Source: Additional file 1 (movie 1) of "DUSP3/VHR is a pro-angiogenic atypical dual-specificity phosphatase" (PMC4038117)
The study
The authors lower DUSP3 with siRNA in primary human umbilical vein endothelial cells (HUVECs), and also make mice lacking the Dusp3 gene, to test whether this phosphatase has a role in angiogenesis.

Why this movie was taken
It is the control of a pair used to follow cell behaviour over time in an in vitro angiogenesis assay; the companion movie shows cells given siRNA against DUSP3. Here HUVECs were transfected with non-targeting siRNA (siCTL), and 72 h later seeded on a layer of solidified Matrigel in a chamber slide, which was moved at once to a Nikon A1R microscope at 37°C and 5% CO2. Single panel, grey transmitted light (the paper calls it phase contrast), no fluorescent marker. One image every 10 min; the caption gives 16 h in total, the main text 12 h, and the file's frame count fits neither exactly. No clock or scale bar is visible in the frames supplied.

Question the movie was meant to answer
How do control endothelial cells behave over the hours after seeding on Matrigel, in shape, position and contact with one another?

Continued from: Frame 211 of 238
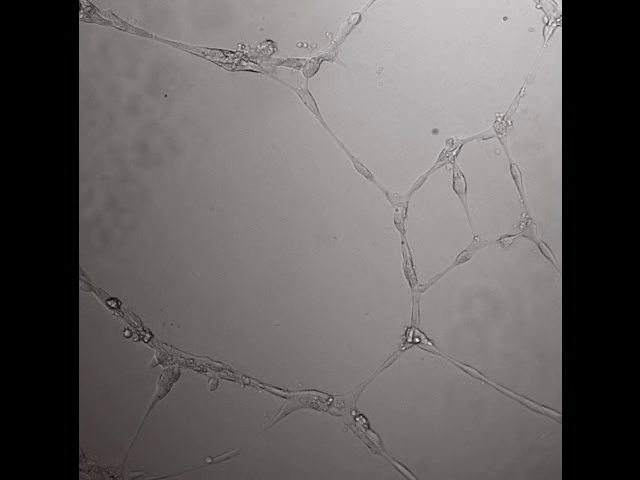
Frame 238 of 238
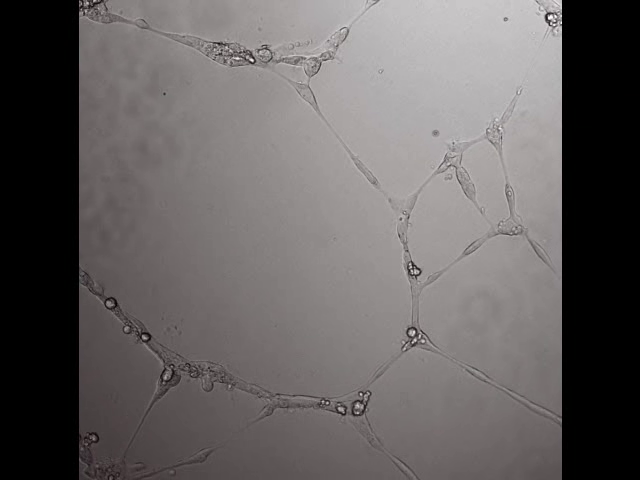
The endothelial network keeps its main cords, but more of its cells die within it. In the upper-right corner, a cell retracts its downward process, blebs and then shrinks into a dark body, while its strand to the right-edge cluster thins to a faint thread that is still visible at the end. A central-cord cell follows the same course late on, going from blebs to a refractile ball within about 20 min, and more bleb clusters condense at the lower cord's two ends. Blebbing followed by compaction in attached cells fits apoptosis better than settling debris, though no death marker confirms this. Neighbours still bridge the cords.

The fan-shaped cell's downward strand shows the opposite fate: its cell rounds, becomes two round bodies, then re-elongates into a spindle stretch with the link kept, consistent with division under tension.

Meanwhile the right-hand peak slides into the adjacent junction and the two merge, probably by shared contraction. Both small meshes stay closed, so control cells end with a sparse, still-remodelling network.

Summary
Endothelial cells build this network by adhering to the gel, probing with processes, and pulling on contacts that hold. The file holds 96 distinct images, each repeated 2–3 times, so at 10 min per image it spans about 16 h. At frame 1, many cells were isolated or in short chains, with one small mesh closed. By frame 37 (about 2.3 h), most had become spindles in branching cords, and the area they covered had fallen from about 29% to 22% of the field. By frame 41 (2.7 h), the upper cord had joined the central chain. By frame 98 (6.5 h), facing processes had closed large meshes and coverage had settled near 19%, where it stayed. Thereafter the network remodelled: cords zipped together, cells moved along them, the upper mesh collapsed into a compact bundle, and weak arms parted, some later reconnecting. Cells divided throughout. Dying cells appeared singly from about frames 51–88 and accumulated after frame 163. At frame 238, nearly all cells in view formed one sparse connected network, with two small meshes newly closed at the right. Actomyosin traction and junctional adhesion probably drive this, but neither was measured.

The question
Control cells change from flattened, ruffled or rounded forms into spindles. They contact neighbours mainly through extending processes, as reported for HUVECs on Matrigel (PMC3013101), then shift along cords and gather at junctions. Contacts are selective and reversible: the left-hand pair's link formed (38), broke (43) and returned (46). Frames 1, 37, 48 and 98 show assembly; 152–238 show remodelling, reconnection and probable death. The movie answers the question clearly for shape, position and visible contact in this one field. It answers only partly for mechanism, since junction sealing, force and lumens are invisible, and the first attachment was missed. Alone, it says nothing about DUSP3's effect. The companion field also elongates, links and thins into cords, so one field of each cannot settle a difference; replicate counts are needed.

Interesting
First, cells divide inside cords (46–48, 106–111, 123–128, 231–236). Usually the cord holds, but the bridge's link to the central chain nearly vanished while its cell rounded, and the daughters restored it. Neighbours or retained adhesions may carry tension during rounding. I am sure of several divisions, not of the mechanism. An earlier time-lapse of HUVECs on Matrigel saw minimal proliferation (PMC3013101), so the frequency here deserves counting. Test with histone and VE-cadherin reporters, then laser-cut cords around mitotic cells.

Second, small meshes shrink and parallel cords merge (upper mesh, 98 to 238; lower-left strands, 152–181), yet new meshes close at the right, so coarsening is local rather than field-wide. Contractility may set mesh size by removing short or weak sides; in carcinoma cells on Matrigel, blocking myosin II slows the opening of cell-free holes (PMC6834294). The cause here is only probable, and gel deformation could contribute. Test with blebbistatin washout and bead-based traction mapping.

Third, attached cells bleb and condense into refractile balls within 20–50 min (83–88, 173–181, 188–201, 231–236) while cords stay continuous beneath most of them. One such body stayed on the network for about 4 h. Brief blebbing alone is not death, since a left-hand cell blebbed at 53 and respread by 56. I am fairly sure most compact bodies arose in place, but some clearly drift and settle. Neighbours may bridge dying cells before releasing them. Test with live caspase-3/7 and membrane-integrity dyes, plus caspase inhibition, scoring cord survival.

